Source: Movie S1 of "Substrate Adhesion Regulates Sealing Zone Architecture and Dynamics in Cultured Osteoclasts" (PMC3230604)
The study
The authors plate osteoclasts, differentiated from RAW 264.7 cells with RANK-L and M-CSF, on glass patterned with adhesive vitronectin areas and non-adhesive PLL-g-PEG areas. They test what substrate adhesiveness does to the sealing zone, the ring-like, actin-rich adhesive structure built from podosomes that osteoclasts need to degrade bone.

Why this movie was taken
It is the live record of sealing zones on a striped pattern. Green is GFP-actin, stably expressed, which shows the sealing zones as rings; blue is TRITC-labelled PLL-g-PEG, which marks the non-adhesive barriers. The unlabelled stripes between the blue lines are vitronectin. Stripes are 9.5 µm wide and barriers 2.5 µm wide, which gives the scale; the frames shown have no scale bar or clock. Single panel, fluorescence time-lapse, no drug treatment mentioned. The caption gives 50 min in total and 10 s resolution; with 250 frames these do not match exactly (50 min would be about 12 s per frame).

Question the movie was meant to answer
How do sealing zones behave over time on alternating adhesive and non-adhesive stripes, at the barriers, along the stripes and in relation to their neighbours?

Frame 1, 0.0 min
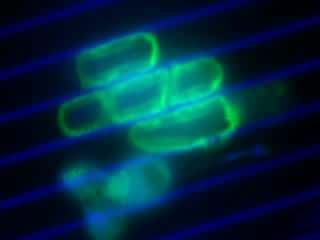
An osteoclast degrades bone inside a sealed pocket bounded by a sealing zone, a dense belt of podosomes. Each podosome has an actin core surrounded by a looser actin cloud linked to integrins, chiefly αvβ3, which binds vitronectin. From other work, podosomes turn over within minutes, so a ring can expand, move, fuse or collapse by assembling podosomes on one side and losing them on the other. Here GFP-actin reports the belts, while PLL-g-PEG barriers deny integrins a ligand. The experiment asks whether a 2.5 µm gap in adhesion stops a ring, and how rings confined to one stripe treat their neighbours.

At the start, five closed or nearly closed sealing zones occupy three adjacent vitronectin stripes. Each fills its stripe's width, running straight along the barriers but curving where its ends lie on open vitronectin, so the adhesive boundary already shapes the belt. The middle stripe holds three rings in a row, their actin meeting at shared borders. Actin is unevenly distributed, densest at the right-hand ends of the upper and lower rings, perhaps where podosomes are most crowded. The rings probably belong to one osteoclast spanning the barriers, though no membrane marker confirms this. The blurred, rounded bodies nearby are probably poorly spread cells above the focal plane.

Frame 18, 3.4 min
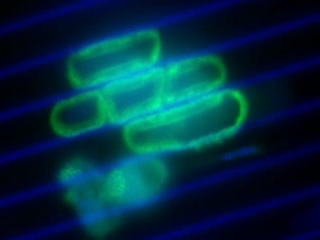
The sealing zones are expanding along their stripes while the barriers hold them sideways. The upper ring lengthens by about 3 µm, mostly at its left end, and the lower ring by about 5 µm, with each moving end advancing at under about 1 µm/min. The left ring of the middle row holds still at first, then pushes its outer end onto bare vitronectin. Podosomes probably assemble ahead of the outer edge while older ones are lost behind it. The dense actin at the lower ring's right end thins as that end advances, consistent with crowded podosomes spreading over a longer front. Along its outer barrier, the same ring's belt is ragged, with small actin tufts but no crossing, perhaps local probing without enough integrin anchorage to advance.

In the middle row, neighbouring belts still abut as distinct borders and do not fuse. I should revise one point: the rounded bodies now resolve clusters of actin dots that resemble podosomes, so parts of them may be attached rather than simply above the focal plane.

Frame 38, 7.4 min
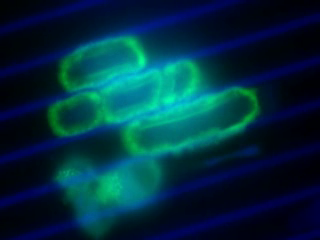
Individual sealing zones now switch from growing to retreating, so the direction of each belt is set locally even if all the rings share one osteoclast. The right-hand ring of the middle row pulls its free end back about 7 µm. Its belt first broadens inward and its outer edge fades, then a compact curved belt re-forms closer to its neighbour. That sequence suggests podosomes assembling on the inner side while the outer ones disassemble, so the ring shrinks without collapsing. The upper ring's right end follows, retreating about 5 µm as its left end gains about 2 µm, so this ring shortens and shifts along its stripe. Retraction of the overlying cell edge could drive both.

The lower ring still advances its right end, at under 1 µm/min. Its outer belt briefly bulges inward off the barrier, then straightens, consistent with weak anchorage there. The shrinking ring and its middle neighbour now show two parallel belts, supporting contact without fusion.

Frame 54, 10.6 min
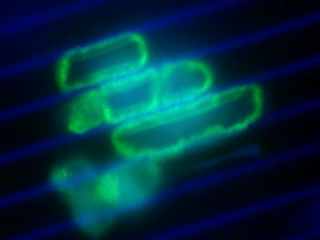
The left ring of the middle row now collapses, losing the enclosed space that a resorption pocket would need. Its free end thickens inward first, while the outer edge barely moves. After about 9 min that edge retreats, by roughly 6 µm over the interval, and the actin-poor centre narrows to a slit and then fills, leaving a dense patch. New podosomes or actin cloud probably build up on the inner side faster than older ones are lost outside. The neighbouring belt stays intact, so the failure is local.

Collapse is not the only outcome of this sequence: the right ring, after its similar retreat, regrows about 4 µm into vacated vitronectin. Its two parallel inner belts draw into one tight border with the middle ring, but their interiors stay separate. The lower ring lengthens about 3 µm at its left end. Its outer belt again buckles inward off the barrier, briefly narrowing the lumen near 8.4 min before recovering, further suggesting weak anchorage there.

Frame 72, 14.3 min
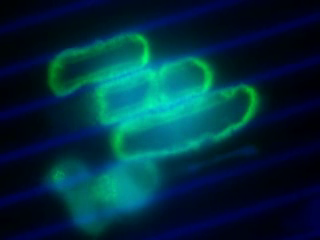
The lower sealing zone divides and then rejoins, so these belts can remodel their topology within minutes. By 11.2 min its outer belt has collapsed inward where it earlier buckled off the barrier. By 11.8 min a large ring and a small one lie end to end. Their shared actin border is dissolving at 13.1 min, and one continuous lumen returns by 13.7 min. Weak anchorage over PLL-g-PEG probably let the belt pinch in, with podosome loss along the border then reopening it. Neighbours can therefore fuse, so the separation in the middle row is not a fixed rule. The recovered ring's outer belt still arcs off the barrier near its right end.

In the middle row, the collapsed ring's patch compacts into a strip parallel to its neighbour's belt, and only one belt remains by 12.4 min. The strip either merged with that belt or disassembled. The survivor's border moves outward by only about 1 µm, so the vacated vitronectin stays almost entirely without a belt, while the upper ring advances its left end about 3 µm.

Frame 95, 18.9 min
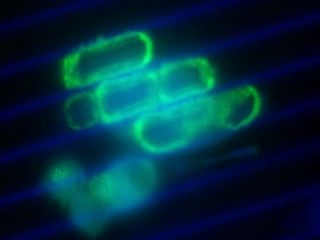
Two sealing zones now shorten by cutting off their ends, a clearer version of the earlier retreats. In the upper ring, a new actin belt crosses the lumen at 15.1 min. The isolated end fills with actin, which fades by 17.3 min, leaving the ring about 4 µm shorter. The lower ring's left end repeats this from 15.9 min, retreating about 11 µm, then regrowing about 4 µm. Podosomes probably assemble across the lumen before the old end dismantles, keeping the remaining pocket sealed.

Between these retreating ends, a small, faint ring appears in the middle stripe at about 16 min and expands to nearly fill its width. The cell must therefore still cover that vacated vitronectin, which weakens retraction of one shared cell edge as the sole cause. The new ring abuts its neighbour without fusing.

The lower ring's outer belt buckles inward again, and by 18.9 min a broad actin zone separates two lumens. Tufts reach over the upper barrier, but no belt crosses.

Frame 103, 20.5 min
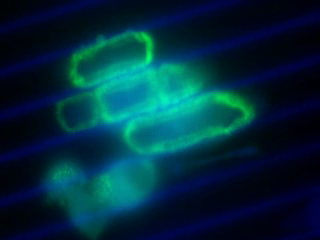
The lower ring repeats its divide-and-rejoin cycle, so pinching is a recurring, reversible state of this belt. The broad actin zone between its lumens condenses into a narrower border by 19.5–19.7 min, then opens between 19.9 and 20.3 min, leaving one continuous lumen. Podosomes were probably lost from the shared border while the surrounding belt persisted. The rejoined ring does not recover its old outline: its right end draws back about 3 µm and gives up the corner against the upper barrier, and a thick oblique belt now cuts across open vitronectin. Its opposite end advances about 3 µm, so the ring shifts along its stripe.

In the middle row, the right ring retreats again, by 3–4 µm; its outer belt dims and its lumen shrinks, resembling the early stage of the left ring's collapse. Meanwhile the new ring extends about 2 µm outward and still keeps its border with its neighbour. The upper ring's thick left end thins mainly from outside, consistent with outer podosome loss completing a retreat.

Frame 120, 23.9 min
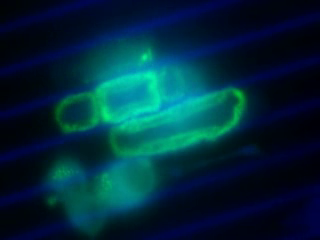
Two sealing zones lose their belts within about three minutes while their neighbours persist, so collapse is local and fast. In the upper ring, the left end broadens and then retreats, and the outer belt arcs off the barrier by 21.7 min. Its lumen closes toward the right end, leaving a dense patch at 23.3 min and a small remnant by 23.9 min. Podosome loss probably outruns assembly once the barrier-side belt loses its anchorage. Diffuse GFP-actin still lies over that stripe, so the cell probably remains above it without an organised belt.

The right ring of the middle row compacts into a strip at 21.7 min, which fades beside a nearly stationary neighbouring belt. That favours disassembly over merging, at least here. By 23.9 min a faint new ring appears in the same place, again abutting the middle ring without fusing. The left ring's lumen partly fills at about 22.7 min but clears again, so filling alone does not commit a ring to collapse.

The lower ring shifts along its stripe: its left end advances about 4 µm as its right end retreats about 2 µm and then regains part of that, the oblique belt rounding back into the barrier corner.

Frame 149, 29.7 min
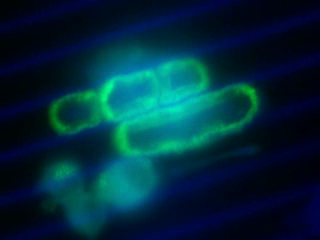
The middle row rebuilds a sealing zone where one had dismantled minutes earlier, so collapse does not leave that vitronectin unusable. The faint right ring gains a complete belt by 24.9 min and extends its free end 5–6 µm by 26.9 min, about 2 µm/min, then nearly stalls. The cell probably still covered this area and could assemble podosomes quickly, with growth stopping as assembly and loss came into balance. By contrast, the upper ring's last actin remnant is gone by about 26 min and no belt replaces it.

As the new ring meets the middle ring, a thin actin-poor line keeps their belts separate, so contact alone does not trigger fusion. The middle ring's opposite end trims its own corner: its belt thickens from about 26 min and swings oblique, and by 28.1–28.5 min it walls off a small pocket beside the lower barrier. That pocket closes by 29.1 min, and a dense, rounded belt remains. This resembles the earlier end cut-offs, with new podosomes probably assembling across the lumen before outer ones are lost.

The lower ring advances its right end about 4 µm. Its left end first retreats about 2 µm, then advances about 3 µm, and in the last minute retreats 2–3 µm again as its belt thickens, resembling the start of earlier retreats. Belts on both sides of the barrier still do not join across it.

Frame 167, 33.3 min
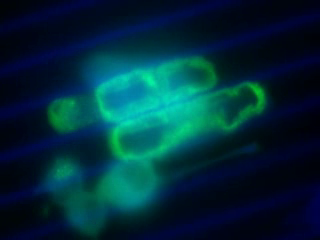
The left ring of the middle row collapses again, but this time toward its free end, so contact with a neighbour doesn't fix where a failing belt ends up. The middle ring first advances about 1.5 µm toward it, with their belts still touching at 31.5 min. From 32.1 min the left ring's inner side broadens and fills the lumen. By 33.3 min only a dense patch remains at the nearly stationary outer end, separated from the middle ring by actin-poor vitronectin. Podosomes were probably lost beside the neighbour as actin built up in the lumen; whether the middle ring's advance triggered this is unclear.

The lower ring divides a third time. Its outer belt buckles off the barrier by 32.1 min, and within about a minute a broad actin zone separates two lumens, again implicating weak barrier-side anchorage. Both ends nevertheless advance 1–2 µm, so the left-end thickening I read as a possible retreat did not lead to one. The right ring also resumes growing, by about 2 µm.

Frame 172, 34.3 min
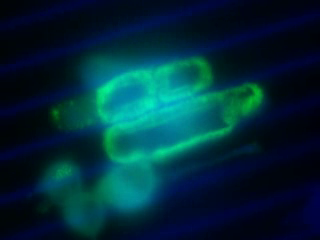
The left ring of the middle row finishes dismantling within about a minute, from the inside outward. Its dense patch clears first on the lumen side, leaving a crescent at the nearly stationary outer edge by 33.7–33.9 min, then a few actin dots there and along both barriers by 34.3 min. The dots are probably residual podosomes or small podosome clusters after the connecting actin cloud was lost. Faint GFP-actin persists over that vitronectin, so the cell probably still covers it.

The lower ring reopens for a third time, but along a new path. Actin between its lumens thins by 33.9 min, and its outer belt straightens back against the barrier, so the anchorage there is weak but recoverable. Meanwhile actin builds inward at the right end, leaving only a small dark pocket by 34.3 min; this resembles earlier end cut-offs, though the end itself has barely retreated. The left end advances about 2 µm, so the two ends behave independently.

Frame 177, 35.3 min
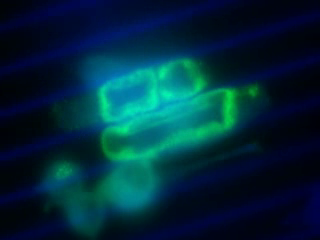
The lower ring completes the end cut-off suspected a minute ago, replacing about 8 µm of its right end with a new transverse belt. Actin fills the isolated pocket by 34.5–34.7 min, then clears from its outer side while the inner edge, which barely moves, condenses into a dense, straight belt by 35.1 min. The ring thus stays closed as its end dismantles, supporting assembly of a new front before loss of the old one. The last remnant, a small actin cluster, persists beside the upper barrier, so podosome loss across the abandoned vitronectin was uneven.

As that belt matures, the lower ring's outer belt thickens inward from 34.9 min with a scalloped inner edge, its outer side hardly moving. This probably reflects new podosomes on the lumen side and may precede another division, but the lumen remains open.

In the middle row, the right ring's free end retreats about 2 µm, still without fusing with its neighbour, and the collapsed left ring's residual dots fade.

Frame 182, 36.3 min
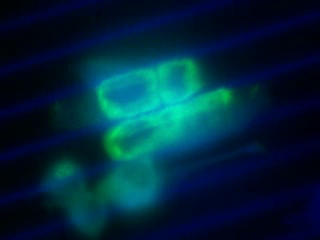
The lower sealing zone loses its right half as the inward-thickening outer belt turns into a local collapse, leaving only a lumen about 10 µm long near its left end. From 35.5 to 35.7 min, the outer belt sweeps off the barrier and broadens across the lumen, and by 35.9 min diffuse actin fills the right half. The transverse belt completed about a minute ago then dismantles from its outer-barrier corner toward the opposite barrier, where a dense patch survives at 36.3 min. So a newly condensed front is not necessarily stable; it probably fails once the adjoining belt loses its anchorage.

A broad, oblique actin zone now closes off the surviving lumen, perhaps as the precursor of a new end belt. The sharp left belt argues against focus loss alone. This resembles earlier divisions, but here no second lumen remains.

The right ring of the middle row retreats its free end by about 1 µm and thickens inward, narrowing its lumen, while its border with the middle ring holds.

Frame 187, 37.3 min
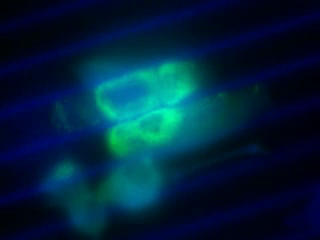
The lower sealing zone survives its right-side collapse by opening a new enclosed pocket before the old one has closed. By 36.7–36.9 min a small dark lumen appears within the oblique actin zone, just beyond the old left lumen, which fills with actin by about 37.3 min. By then the new pocket has a thick belt around it. The left end barely retreats, leaving a patch of actin outside the new lumen. Podosomes probably assemble across the old pocket while actin inside the oblique zone is locally lost, so that zone hollows out and its far side becomes an end belt. The abandoned right patch disperses to a few dots beside the barrier.

In the middle row, the right ring's inward thickening now fills most of its lumen as its free end retreats about 2 µm, resembling earlier collapses. Conversely, dots of actin gather from 36.7 min into a faint band across the vitronectin the left ring vacated. These are probably new podosomes, which would mean the cell still covers that site; no closed ring is clear yet.

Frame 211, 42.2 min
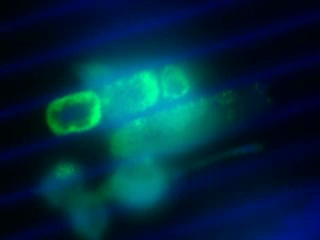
Three sealing zones dismantle while one reassembles and matures, so the cell's podosome belts turn over across stripes without staying fixed at any site. The lower ring's relocated pocket proves short-lived: its lumen narrows to a slit by 38.2 min, becomes a dense patch by 39.0 min and is nearly gone by 40.6 min, so its "survival" was only a brief delay. The middle ring, intact until now, also fails. Its left belt dissolves from about 39.8 min as actin fills the lumen toward the right end, then that patch thins to a band.

The faint dots at the left end of the middle row close into a round ring by 38.2 min, which lengthens about 5 µm by 41.4 min, squares off against the barriers, and brightens. Actin freed by the failing rings might feed it, but this is a guess. The right ring compacts and breaks into dots, then rebuilds as a small ring by 42.2 min. Dots also gather on the lower stripe's vacated right side, perhaps nascent podosomes.

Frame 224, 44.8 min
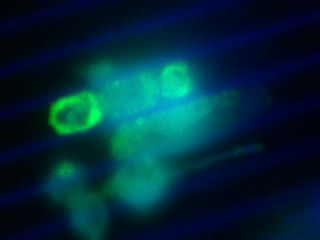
The middle ring finishes dismantling while the small right ring completes its belt, then starts to fill in, so even a newly rebuilt sealing zone holds an open lumen only briefly. The middle ring's last band, beside the right ring, fades in place by about 43.4 min, leaving scattered actin dots, probably residual podosomes, within diffuse GFP-actin. Because the band neither moves nor merges across the gap, disassembly again fits better than fusion. The right ring brightens into a closed belt over the same minute, but actin recycling between the two remains a guess.

From 44.0 min, the right ring's belt thickens inward until only a small, dim lumen remains, while its outer edge holds. Podosomes or actin cloud are probably building on the lumen side, as before earlier collapses. The left ring thickens beside its former neighbour, its free end retreats about 1 µm, and an actin patch appears in its lumen by 44.8 min. On the lower stripe, the most distant dots fade, but nearer ones link by about 43.4 min into a faint actin loop roughly 5 µm across, which persists at 44.8 min; rebuilding there is slow rather than abandoned.

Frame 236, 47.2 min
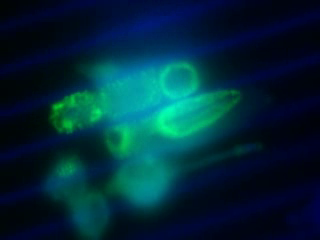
The lower stripe rebuilds two sealing zones within about two minutes, one of them reaching the faint actin loop that had persisted there. An oblique actin band appears at 45.2 min, broadens into an oval and opens a lumen by 46.4 min. By 47.2 min it has become a spindle-shaped ring about 23 µm long, apparently joining the loop toward its right tip. Its outer belt tapers away from the barrier, so podosomes there probably form across open vitronectin before anchorage at that edge is complete. A smaller ring opens within the actin patch at the stripe's left end, still separate.

The middle row's right ring loses its compact belt, then reopens as a round ring about 10 µm wide, so inward thickening doesn't always end in lasting collapse. Conversely, the left ring breaks up in place from 45.6 min into clusters and dots. Its actin cloud is probably lost before its podosome cores, unlike the earlier inward filling. The rings still don't join across PLL-g-PEG.

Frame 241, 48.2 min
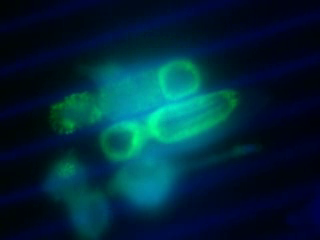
The lower stripe's two new sealing zones grow toward each other, turning recently vacated vitronectin back into enclosed pockets within a minute. The small left ring nearly doubles its length to about 12 µm, gaining most on the side facing its neighbour, and its enlarged lumen now has a complete belt. The spindle-shaped ring advances its facing end about 2.5 µm, while its outer belt moves toward the barrier and its pointed tip blunts. This fits new podosomes filling out the stripe until the adhesive edge stops them, as I guessed for that tapered belt. By 48.2 min, actin bridges the narrow gap between the rings, but their lumens remain separate, so this is contact without fusion so far.

In the middle row, the right ring widens slightly and flattens against its barriers. The broken-up left ring dims steadily, its clusters shrinking to peripheral dots that barely move, supporting disassembly in place. Opposite fates on adjacent stripes again point to local control.

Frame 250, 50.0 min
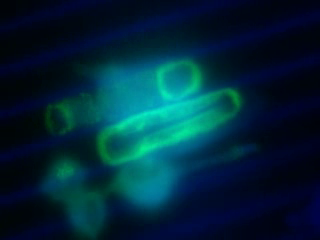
The lower stripe's two sealing zones fuse into a single belt about 43 µm long, the clearest merger so far because these rings assembled separately rather than pinching from one parent. Their facing ends close the gap by 48.6 min, forming an X-shaped junction. Over the next minute the outer belts fill out sideways toward the barriers, while the shared border thins and opens, leaving one continuous lumen by 49.8 min. Podosomes were probably lost from the border while new ones extended the outer belts, so the pocket could stay sealed. Actin tufts beside the old junction may be border remnants. The right tip blunts as it advances about 1 µm, and the ring still does not join its middle-row neighbour across PLL-g-PEG.

In the middle row, the left ring's dots dim until about 49.4 min, then a small ring closes at its outer end by 50.0 min, with a new transverse belt. The break-up I called disassembly therefore left a site for rapid reassembly. The right ring squares off further against its barriers.

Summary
An osteoclast seals its resorption pocket with a belt of podosomes anchored by integrins, and podosomes are known to turn over within minutes. Here GFP-actin shows belts confined to vitronectin stripes but constantly remodelled. Five rings start across three stripes, and expand along them until about 3 min. Retreats begin between 4 and 5 min, and the middle row's left ring collapses at about 10 min. The lower ring divides and rejoins repeatedly (11–14, 18–20 and 32–34 min), usually after its outer belt buckles off the barrier. The upper ring dismantles by about 24 min and is not replaced. Other sites rebuild: the right ring from 23.9 min, the left at about 16, 38 and 50 min. Between 36 and 43 min the lower and middle rings fail. The lower stripe then assembles two new rings (45–47 min), which fuse by 49.8 min. Local imbalance between podosome assembly and loss probably drives these changes. One cell probably spans the stripes, though no membrane marker confirms it.

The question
The movie answers this partly. Barriers: no complete belt crosses PLL-g-PEG. Belts flatten against it (0.0, 18.9 min), and actin tufts reaching over the upper barrier (18.9 min) do not become a crossing. Along stripes: ends advance by several micrometres at up to about 2 µm/min, retreats can reach 3–4 µm/min, and rings can divide, collapse or re-form in place (33.3, 42.2 min). All rates assume 12 s per frame; at the stated 10 s they would be a fifth higher. Neighbours: rings on adjacent stripes never join. Rings on the same stripe can abut for many minutes without fusing (18.9, 33.3 min) or merge (48.6–49.8 min; result at 50.0 min). Confinement is clear. What decides fusion or collapse is not, because there is one field, no uniform-vitronectin control, and no integrin or membrane marker.

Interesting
1. Ends are sometimes cut off by a new transverse belt before the old end dismantles (15.1, 28.1–28.5, 34.5–35.1 min). This could preserve the seal while the pocket shortens. The sequence is clear, but sealing is a guess. Test it by following a podosome-core marker with vinculin, and whether a small fluorescent tracer can enter the lumen.

2. The middle ring's two end borders stay within about 2–3 µm of their starting places until it fails near 40 min, and the right ring does not spread into the vacated site afterwards. The lower stripe's rings, by contrast, fuse. The fixed borders are clear, their cause uncertain: they may be contacts between separate osteoclasts, which in culture can reorganise actin where their belts meet (PMC5979552), or a boundary inside one cell. Test it with a membrane marker. The lower ring's repeated buckling along its outer barrier could likewise mark a cell edge.

3. Dismantled sites often rebuild within minutes, but the upper stripe does not. Residual podosomes or retained integrins might seed new belts; a faint loop of dots on the lower stripe persists until a new ring reaches it (43–47 min). I am confident about the rebuilding, less so about seeding, since the upper stripe also kept diffuse actin. Test it by tracking β3 integrin and cores at high resolution, then laser-ablating residual dots to see whether rebuilding fails.

